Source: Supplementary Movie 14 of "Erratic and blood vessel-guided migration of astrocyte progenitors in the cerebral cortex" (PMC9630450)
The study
The authors label cells that arise in the ventricular zone of the mouse cortex by in utero electroporation, and follow astrocyte progenitors in brain slices and in living animals to learn how they reach their positions.

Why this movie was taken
It is part of the in vivo two-photon imaging, done to check cell behaviour in intact brains and not only in slices; this one is at P0 (day of birth). Flt1-DsRed mice express DsRed in vascular endothelial cells (magenta here). The rDIO plasmid system labels astrocyte progenitors with GFP (green); it was introduced at E15 in the embryo imaging, and the day is not restated for P0. Upper panel: xy view; lower panel: xz view of, presumably, the same volume. The white arrow marks one GFP-positive cell. The clock appears to be h:mm, 00:00 to 04:28. The methods give 1 µm z-steps and 1 min intervals. No scale bar is visible in the frames supplied.

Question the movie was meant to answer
What, if anything, does the marked GFP-positive cell do over time in the intact P0 brain, in shape and position?

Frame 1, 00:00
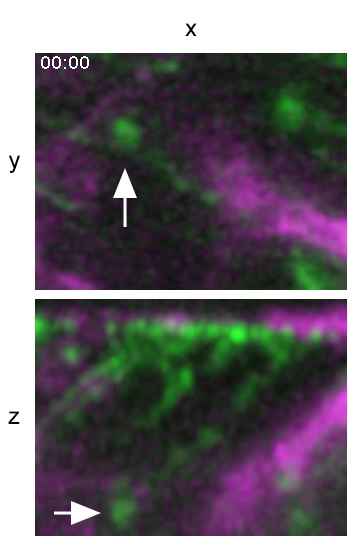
The system is the upper cortex of a living newborn mouse, at the stage when neuron production is largely over and astrocyte progenitors are spreading out. Such progenitors are known to derive from radial glia of the ventricular zone, far below, so they must travel to populate the cortical layers. The vessels are growing into the same tissue, and other glial precursors, such as oligodendrocyte precursors, can crawl along them. The movie asks whether one progenitor in an intact brain with circulating blood stays put, wanders, follows a vessel or changes shape.

DsRed-positive endothelium lies along the top of the depth view, probably as pial vessels, and a thick vessel slants through the cortex below. GFP-positive profiles crowd beneath the surface and send branches downward; these are probably pial endfeet and fine processes of labelled glia, with perhaps some cell bodies.

The marked progenitor sits deep below this layer, with a compact, rounded soma lying apart from the thick vessel. Faint GFP spots trail from near it toward the vessel and upward, perhaps a thin process, though they could belong to another cell. A single time point cannot show whether the progenitor is resting, pausing between movements or rounding up to divide.

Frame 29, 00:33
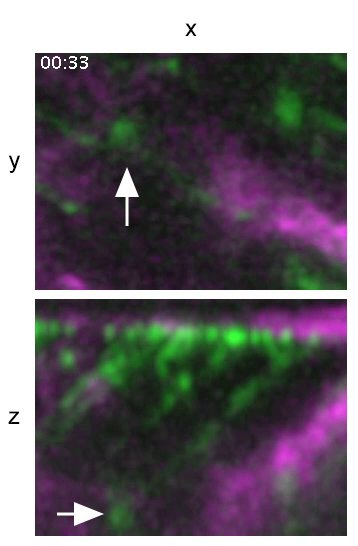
The marked progenitor has stayed essentially in place for half an hour: its soma remains compact, deep and apart from the thick vessel, with no displacement beyond the small shifts shared with its surroundings. It has not divided. This weakens the idea that it was rounding up for mitosis but does not exclude it, because a cell can stay round for tens of minutes before splitting. Its GFP looks fainter, which at this depth may be only signal loss.

The trailing spots now look more like one thin process. Around 00:16 they join into a nearly continuous thread rising obliquely from near the soma, in both the surface and the depth view. The thread overlaps the vessel from above but is separated from it in depth, so there is no sign of vessel contact here. A pausing migratory cell could keep such a process while its soma waits, but a neighbour's fibre remains possible.

From above, a fainter strand also points at the soma's opposite side. No matching strand appears at the soma's level in depth, whereas oblique fibres pass far above it there, so a second process, and with it a bipolar shape, is not supported.

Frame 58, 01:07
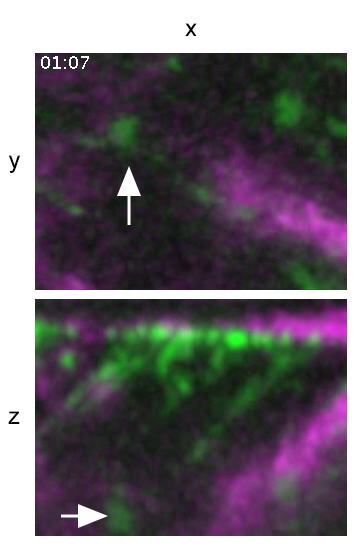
The marked progenitor is still parked. Its soma has kept its place relative to the vessel and the neighbouring labelled soma for more than an hour, with slight changes in outline no larger than the flicker between time points. It has not split, which makes mitotic rounding less likely, since mitosis in cortical progenitors usually takes under about an hour. A long pause, or a cell that has settled here, fits better, and the movie cannot yet separate the two.

The oblique thread persists on its side toward the vessel, intermittently visible. Around 00:55 to 01:01 it lines up in depth with a fibre that climbs toward the pial surface, parallel to other GFP-positive fibres. If it belongs to this cell, the progenitor probably keeps a pia-directed process while its soma rests; it could equally be a neighbour's radial fibre. The strand on the opposite side remains faint, with no clear extension or retraction, and the soma remains off the vessel.

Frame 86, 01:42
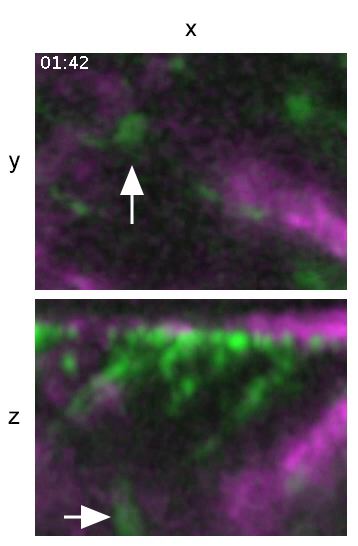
The marked progenitor is still holding its position. Its soma shifts slightly, but the neighbouring labelled soma shifts at least as far in the same direction, so this is tissue or preparation drift, not migration. After 1 h 42 min without splitting, a division arrested in rounded form is now improbable. The cell is more likely pausing or settled.

Its outline in depth cannot yet be read as a change of shape. At 01:42 the soma looks taller and slightly tilted, drawn out toward the pia, but a similar tall shape at 01:18 had shortened by 01:24, and the soma looked compact again at 01:36. Its lower end also lies at the floor of the imaged volume and is probably cut off, so these swings are as likely to come from weak, clipped signal as from a changing leading pole.

The strand on the side away from the vessel keeps reappearing in the same place when seen from above. In depth no strand sits at the soma's level there, while oblique fibres cross well above it, so the strand is more likely a neighbour's fibre than this cell's process. The pia-directed fibres also persist, and the soma shows no approach to the vessel.

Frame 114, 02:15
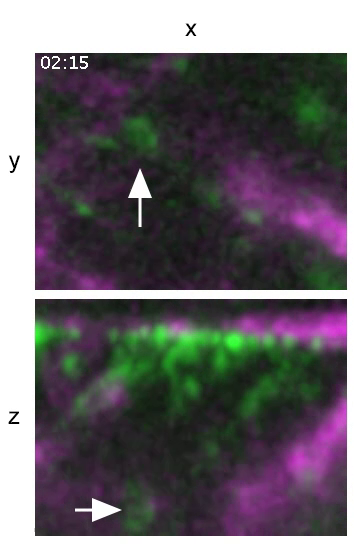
The marked progenitor still shows no clear independent migration after two and a quarter hours. Its soma creeps slightly sideways, but the neighbouring labelled soma moves about as far in the same direction, while the labelled layer at the pia barely moves. The deep tissue is therefore probably shearing a little under the surface, or the brain is tilting slightly in the preparation.

The taller outline at 01:42 did not develop into sustained elongation. The soma alternates between taller and shorter shapes, still tall around 01:50 to 01:54 and shorter at about 02:00 to 02:04, with its base at the floor of the imaged volume, so this is flicker rather than a trend. At 02:15 the soma looks broader and more diffuse, but the neighbouring soma blurs too, making real swelling or spreading doubtful. No second soma has separated from it.

The short strand on the side away from the vessel appears to reach the soma around 01:48 to 01:58 and drifts in the same direction, as the other deep structures do. It still has no counterpart at the soma's depth, so a neighbour's fibre passing above remains the better reading. The progenitor remains off the thick vessel, and a stable or long-paused cell still fits best.

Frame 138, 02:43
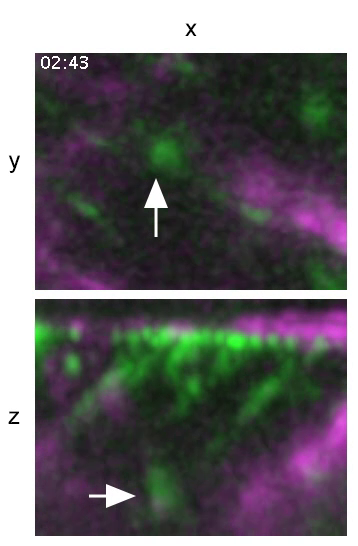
The marked progenitor is now migrating, so it had been pausing rather than settled. Over 28 minutes its soma moves obliquely, sideways toward the thick vessel and upward toward the pia, by about 1.3 times its own width. The neighbouring labelled soma shifts only slightly and the vessel nearly holds its place, so tissue drift cannot account for this. Most of the advance comes before about 02:34, then it slows, suggesting intermittent movement.

The soma advances roughly along the course of the oblique pia-directed thread. In depth it stretches along its travel, from about 02:30 nearly twice as tall as wide, while the neighbouring soma stays close to round, so part of this elongation is probably real even though the soma's base was cut off earlier at the floor of the volume. It may be translocating into its own leading process or moving beside a neighbour's radial fibre; the link is not resolved. The strand on the other side stays behind and is increasingly separated, as expected of another cell's fibre. The soma remains single, and a gap still separates it from the vessel, so vessel-guided crawling is not shown.

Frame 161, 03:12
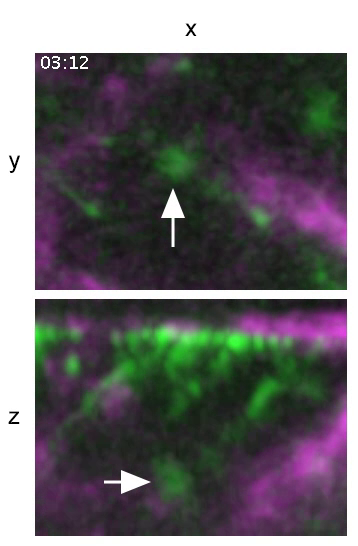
The marked progenitor keeps advancing at first, but much more slowly than in its earlier burst, and then nearly stops. Over 29 minutes its soma gains only about half its own width, still obliquely toward the vessel side and slightly upward toward the pia, almost all of it before about 03:00. The neighbouring soma shifts the same way, so part of the sideways movement is tissue drift, although the pia-directed fibre hardly moves. The remaining gain keeps the earlier heading. A slow phase fading into a stall after a faster one fits intermittent migration.

The soma's tall, tilted outline becomes rounder and broader by 03:01 to 03:12. This could mean the cell body is relaxing between advances, though signal is weak here. Ahead of it, patchy GFP now lines up from the soma to the thicker fibre climbing toward the pia, and that fibre has become brighter over the last hour while other oblique fibres at similar depth have not. Both points modestly strengthen the case for a leading process; a neighbour's fibre used as a track would look similar. The soma has not divided, and it remains separated from the vessel in depth.

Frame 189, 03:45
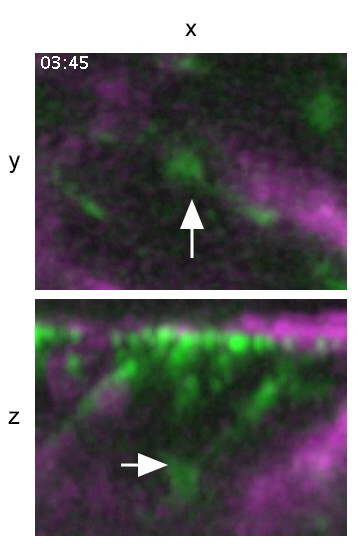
The marked progenitor first stalls, then starts a new advance, probably drawing its cell body toward the base of a leading process. Its soma hardly moves until about 03:30, then travels roughly half its own width by 03:45, mainly toward the vessel side. The neighbouring labelled soma and the strand behind stay almost in place, so this gain is hard to put down to drift. The soma shows little rise toward the pia until the last few minutes.

The thread ahead is the better evidence. From above it now runs as a faint but continuous line from the soma to the thicker pia-directed fibre for most of the interval; in depth it is clearest around 03:22 and again at 03:45, when the soma tapers toward it. This strengthens the case that the fibre is the cell's own process, although a neighbour's radial fibre used as a track remains possible. The gaps in depth in between are probably weak signal, not retraction. The soma remains single and separated in depth from the thick vessel.

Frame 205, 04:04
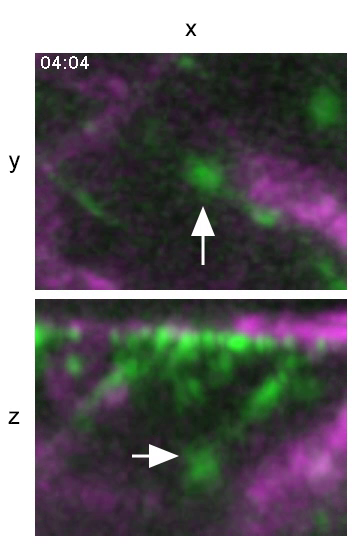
The marked progenitor continues the second advance that began at about 03:30, now a little faster, so its migration is not fading into a stop. In 19 minutes its soma moves about four fifths of its own width, obliquely toward the vessel side and up toward the pia, resuming the rise that had stalled. The neighbouring labelled soma, the thick vessel and the near end of the pia-directed fibre barely move, so this is the cell's own travel.

The soma closes the gap to that fibre along the thread's course, and by 04:00 to 04:04 a faint link joins them again in depth. That is what soma translocation would look like, with the cell body probably pulled into a leading process anchored ahead, though gliding on a neighbour's fibre is not excluded. Its tapered outline becomes rounder and brighter. Rising to a shallower level may explain part of this, but the fibre ahead keeps its depth and brightens too while other oblique fibres do not, so GFP may be filling one continuous cell. The strand behind stays put as the soma leaves it. The soma remains undivided and, though closer, still off the vessel in depth.

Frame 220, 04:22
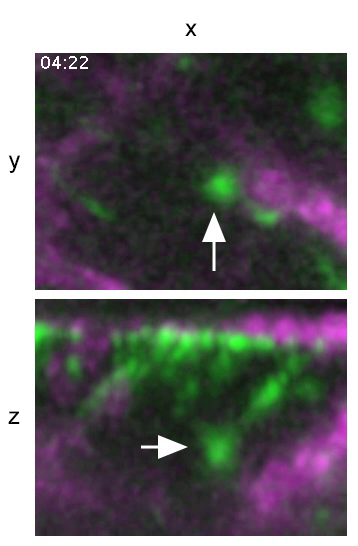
The marked progenitor continues its second advance, and its cell body now looks drawn into the foot of the pia-directed fibre. In 18 minutes its soma moves most of its own width, steadily upward toward the pia, while its sideways travel toward the vessel slows after about 04:13. The neighbouring labelled soma, the vessel and the fibre barely shift, so the cell is covering this ground itself.

From 04:13 to 04:18 the soma tapers directly into the fibre in depth, the clearest continuity so far. The segment between them shortens while the fibre stays put, as expected if the soma is translocating into its own leading process. Cytoskeletal pulling probably drives this, but blurred contact with a neighbour's fibre remains possible. The soma's pia-facing side also broadens into two corners by 04:16 and again at 04:22, perhaps a second short protrusion, though that is near the resolution limit. The soma remains undivided and separated from the vessel in depth, despite lying close beside it from above.

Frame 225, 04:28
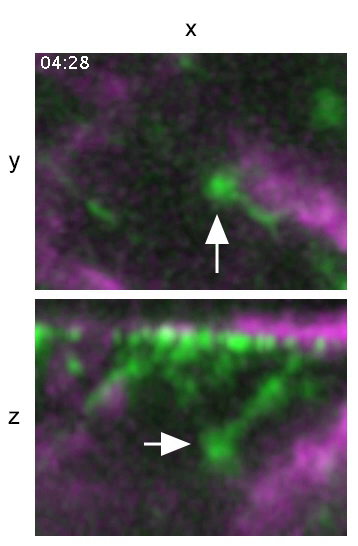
The marked progenitor now shows its attachment to the pia-directed fibre most clearly, while its soma barely advances over these six minutes. By 04:27 to 04:28 a continuous GFP-positive process leaves the soma's vessel-facing upper corner and joins the fibre in depth. From above, the same process runs unbroken along the vessel's edge. Agreement between the two views makes a leading process of its own the best reading, though a tightly apposed neighbour's fibre cannot be fully excluded. The link probably became easier to resolve rather than newly grown, since it had appeared intermittently before.

The opposite corner of the soma fades by 04:28, so the second protrusion I suggested was transient or a blur effect. The soma is still undivided and separate from the vessel in depth.

Over the whole movie, the progenitor waited more than two hours, then advanced in bouts toward the pia, probably by soma translocation. Vessel-guided crawling is not shown, and this brief slowing cannot tell a pause from a stop.

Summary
The system is upper cortex in a living newborn mouse, where glial progenitors derived from the ventricular zone are known to spread out after neuron production wanes. From 00:00 to about 02:12 the marked progenitor stays parked deep beneath the labelled layer under the pia, undivided, with only tissue drift. Between 02:15 and 02:43 its soma advances by about 1.3 times its own width, obliquely sideways and toward the pia, mostly before 02:34, and stretches along its path. It then creeps, nearly stalls from about 03:00 to 03:30, and advances again until about 04:20 before slowing by 04:28. After allowing for drift, it travels about four soma widths. A thin thread ahead, nearly continuous at 00:16 and intermittent afterwards, resolves by 04:27 to 04:28 into a process joining the soma to a pia-directed fibre that climbs to the layer of GFP-positive profiles under the pia. The segment between them shortens while the fibre hardly moves, and the fibre brightens more than twofold from 02:15 while other oblique fibres do not. This fits a soma translocating into its own leading process, probably by cytoskeletal pulling, which the movie cannot show.

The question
The marked cell migrates toward the pia after a long wait. The movie answers the position question clearly: 01:42, 02:43, 04:04 and 04:28 show successive advances beyond the drift of the neighbouring soma. It answers the shape question only partly. The soma stays single, becomes nearly twice as tall as wide in depth during the first advance and is rounder again by 04:04, but before about 02:20 its base is probably cut off at the floor of the imaged volume, so its resting shape is uncertain. The leading process probably became easier to see rather than newly grown, because its course was already visible early. A strand on the opposite side, which looks like a trailing process from above, has no counterpart at the soma's depth and is probably another cell's fibre. The movie does not settle the guidance mechanism: the soma stays off the thick vessel in depth, but its fine processes cannot be followed fully. GFP alone does not prove this cell's eventual astrocyte fate.

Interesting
First, the progenitor waits over two hours, then moves in two bouts separated by a stall of about half an hour. This could reflect pauses for sampling cues or renewed pulling. I am fairly sure of the pattern, but this is one cell. Longer tracking of many cells, with centrosome or calcium reporters, could test what precedes each bout.

Second, the soma appears to follow a process laid down before it moved. Somal translocation is a known mode of radial migration in cortical neurons [PMC4292441], and cortical radial glia are described as translocating their somata while becoming astrocytes in the first postnatal week [PMC5398288], so this cell may be using a mode it inherited from radial glia. Confidence is moderate, because a neighbour's fibre could serve as a track; the shared brightening of soma and fibre argues for one cell. Sparse two-colour labelling would assign the fibre, and laser-cutting it would show whether the soma still advances.

Third, the path and leading process run roughly parallel to the slanting vessel without visible soma contact. Vessel-derived signals might orient the cell, or both might simply follow tissue geometry. Confidence is low. Measuring path-to-vessel angles across many cells, electron microscopy for fine contacts, and blocking vessel-derived chemokine signalling, such as Cxcl12, could distinguish these.

